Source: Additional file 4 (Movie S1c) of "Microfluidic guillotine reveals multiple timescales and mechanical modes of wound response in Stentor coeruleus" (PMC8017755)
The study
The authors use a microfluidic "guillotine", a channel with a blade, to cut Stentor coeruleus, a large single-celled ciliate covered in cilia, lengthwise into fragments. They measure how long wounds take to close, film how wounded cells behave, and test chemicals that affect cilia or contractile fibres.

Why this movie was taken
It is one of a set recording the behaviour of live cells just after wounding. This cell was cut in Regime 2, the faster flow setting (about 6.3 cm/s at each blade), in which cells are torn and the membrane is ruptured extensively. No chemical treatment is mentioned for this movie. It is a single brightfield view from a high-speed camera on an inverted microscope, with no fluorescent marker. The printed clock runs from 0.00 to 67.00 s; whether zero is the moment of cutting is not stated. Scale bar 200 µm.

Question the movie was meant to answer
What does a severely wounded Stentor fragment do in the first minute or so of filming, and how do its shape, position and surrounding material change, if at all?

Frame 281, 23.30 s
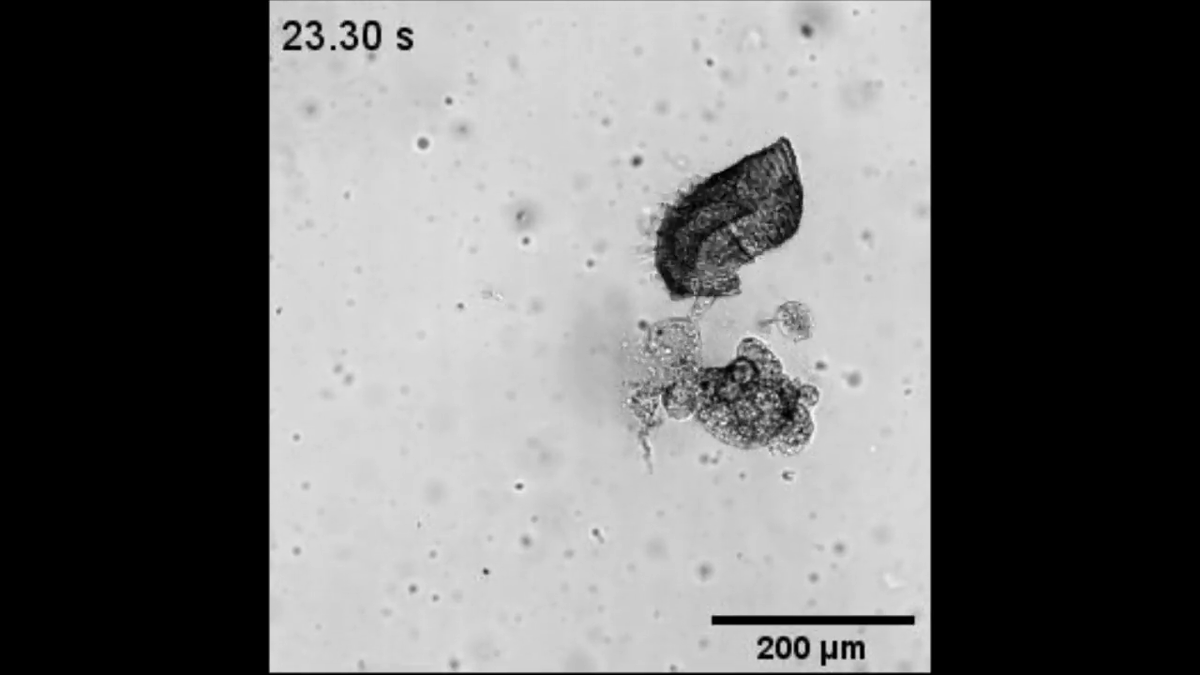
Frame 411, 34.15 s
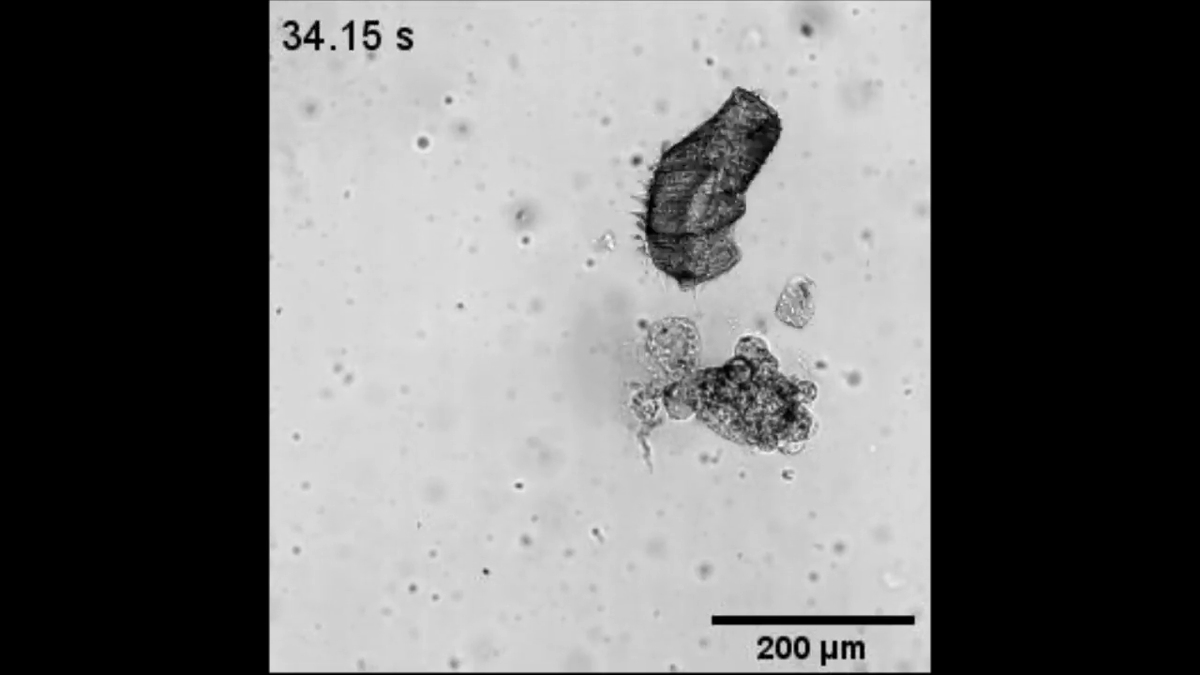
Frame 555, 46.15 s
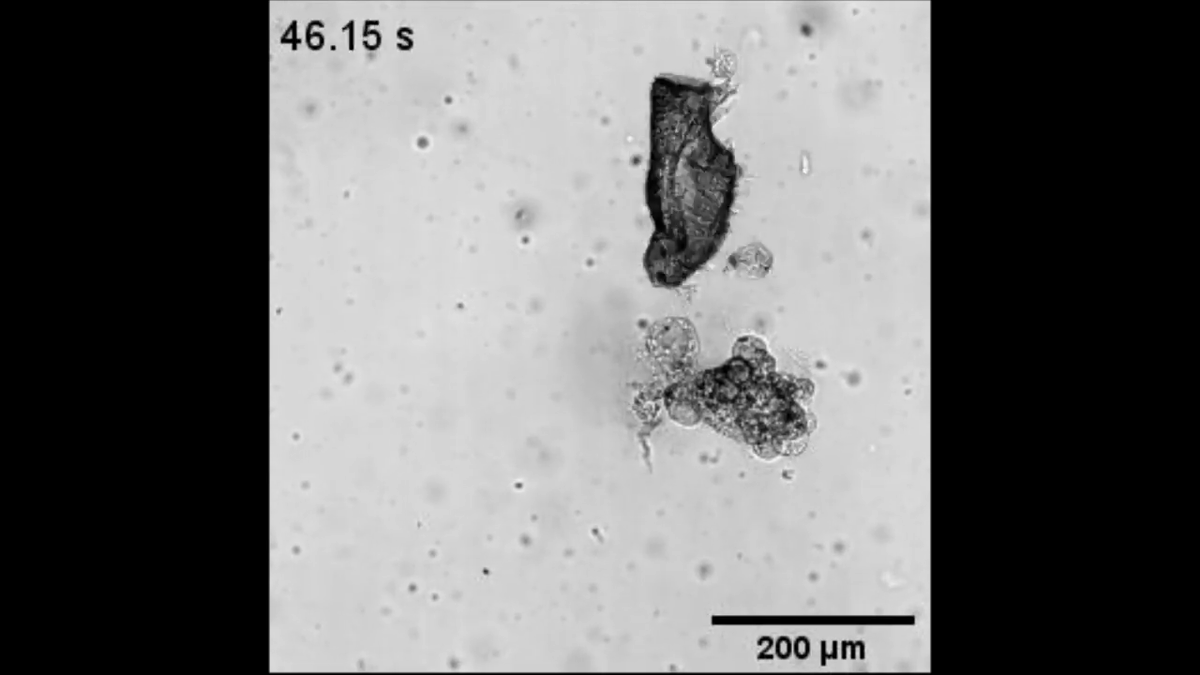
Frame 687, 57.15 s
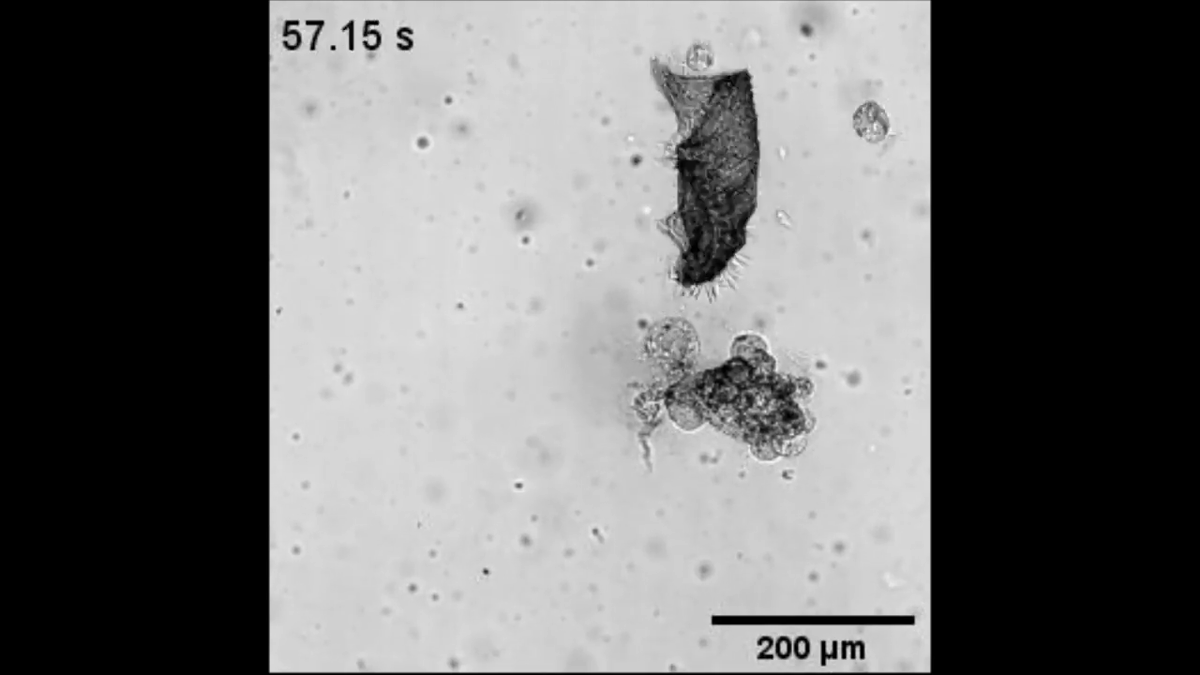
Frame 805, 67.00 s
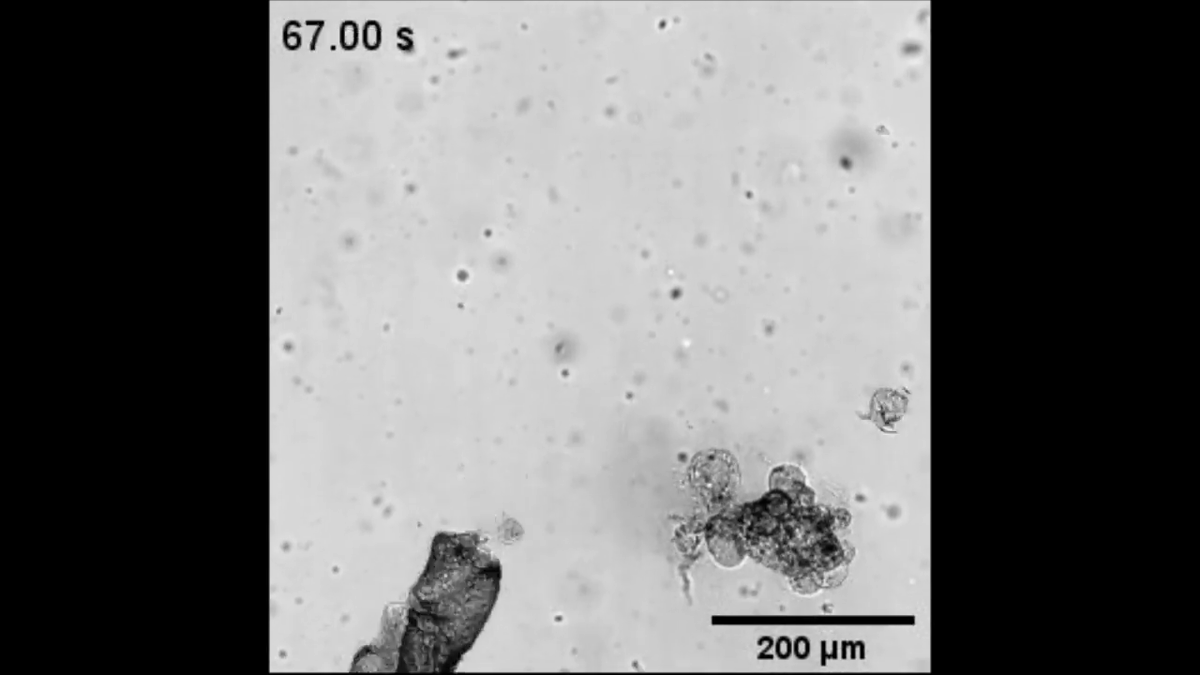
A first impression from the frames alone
Dozens of body turns next to a sac that never rotates: the thread may anchor without storing twist. The kymograph shows repeated turns from about 20 s until the view moves, first about 1.7 s and later about 0.85 s each, so well over 25 turns accumulate. The sac only rocks by about a micrometre, and the spin speeds up rather than stalling or unwinding. A solid strand would be expected to coil, shorten, drag the sac round or snap. A fluid membrane tube can swivel, because lipid flow dissipates torsion. Guess: the thread is a membrane tether that lets the cell keep spinning while still being held. Equally, it may have parted earlier than supposed, since it is hard to see after about 44 s. Twisting of damaged cytoplasm may therefore act only while the neck is thick (about 17-25 s), with pulling finishing the job.

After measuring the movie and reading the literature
Spinning cell fragment stays moored by fine thread
In one film, a torn Stentor fragment spins at least 36 times beside its spilled cytoplasm, apparently still joined to it by a thin thread, while the spilled sac hardly turns and the spin reverses only twice and briefly.

What could not be tested comes first: no label, torque measurement or resolved coil is available, and there is one twisting cell. The claim is limited to that cell.

After severe cutting, this Stentor fragment lies beside its own spilled cytoplasm, stuck to the substrate. The paper uses this movie for its twisting response, in which repeated rotation twists and finally pinches the link. Do the turns really wind it up?

The turns are real. Body position gives 37 peaks between 21 and 58 s, with the period falling from 1.45 to 0.77 s. The same order of body faces appears in all four stretches read frame by frame. The neighbouring sac hardly follows: a granule in it shifts about 9 um in 34 s, though it moved more before 23 s.

The first reader feared the thread was gone by 44 s. A line across the gap beats flanking control strips in 67-89% of frames from 39 to 58 s, against at most 22% in the controls. The line does fade. The body-to-sac gap stays near 29 um. A micrometre-thick solid strand could not take up so many turns elastically (inference). After leaving, the fragment spins in the same sense.

Several results count against simple free swivelling. The spin reverses for part of a turn at about 43 and 47.5 s, from ciliary reversal or recoil. The line jumps sideways at 37 s, perhaps loss of a strand, which could release twist. Some frames show double or beaded lines, so fine coiling remains possible. Nor is the finish visibly a pull: the tip comes almost onto the sac, then the fragment swims away tether-end first, after the stage had been moved. When and why the link parted is unknown.

Rocking of the sac is no proof of coupling, because unconnected dust oscillates too.

The best reading is that twisting and withdrawal may matter while the neck is thick, up to about 22-25 s, and the later thread carries little lasting twist. Membrane tube, flowing cytoplasm and slipping attachment are not separated. None of three other movies repeats it, and none is a fair test.

The paper reports the rotation; in the text, Fig. 3 and legends read I found no turn count, still sac or thread during twisting. Figs 4 and 5 were not viewed. Searches found only distant relatives. This is a modest qualification of a published account, not an established mechanism.

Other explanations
(a) The fluid membrane tube proposed by the first reader is a subset of the best explanation (about 25% of the total); viscous cytoplasm or a slipping attachment fits as well. (b) Twist is stored below resolution, as coiling of a submicron or two-stranded filament with torque too weak to slow the body (about 20%). For: double/beaded lines, two reversals. Against: no shortening seen, spin accelerates, reversals far smaller than the turns put in. (c) The thread breaks and re-attaches or loses a strand, e.g. at 37 s, releasing twist (about 18%). For: 10 px jump. Against: line present before and after. (d) It parted before 58 s and the line is cilia, flow-drawn debris or codec spill (about 7%). For: fading score, 67% detection at 39-42 s. Against: line stays near one place on the sac and above both flanking strips. Separate question: brief reversals may be ciliary reversal or recoil; not decided.

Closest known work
Nearest and only paper opened: PMC8017755 (Fig. 3). Same: this movie, repeated rotation, detachment, thin fibre in the pulling mode. Left as new: in one cell, a count of turns, a nearly still sac, and a thread line lasting to ~58 s, which qualifies 'twisting and eventual pinching'. It cites rotokinesis in Tetrahymena and Stentor division (its ref. 43; original not found by my searches, checks, not opened). Abstracts only: PMC5576516, friction-driven scission of pulled membrane tubes, molecular scale, no rotation; PMC6355196, simulated dynamin-driven membrane torque; PMC3211838, lipid nanotube mechanics, no twist; PMC11018760 and PMC13525611, Stentor surgery and wound survival, no tether in abstract. The claim that fluid tubes dissipate torsion was not traced to a paper.

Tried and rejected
Sac rocking in step with the body as a test of an intact thread: rejected, because control dust and the far debris cluster also correlate with the body. Abrupt fall in rocking as a sign of breakage: decline is gradual (granule sd ~2-2.6 px at 21-25 s to ~0.7 px after 53 s). Counter-rotation after release: not seen in poses viewed. Progressive shortening: none, but the measure is body-to-sac gap. Coils: resolution inadequate. Tip position at 17-20 s unreliable because body and debris merge in the mask. First displacement script failed and was replaced by template matching.

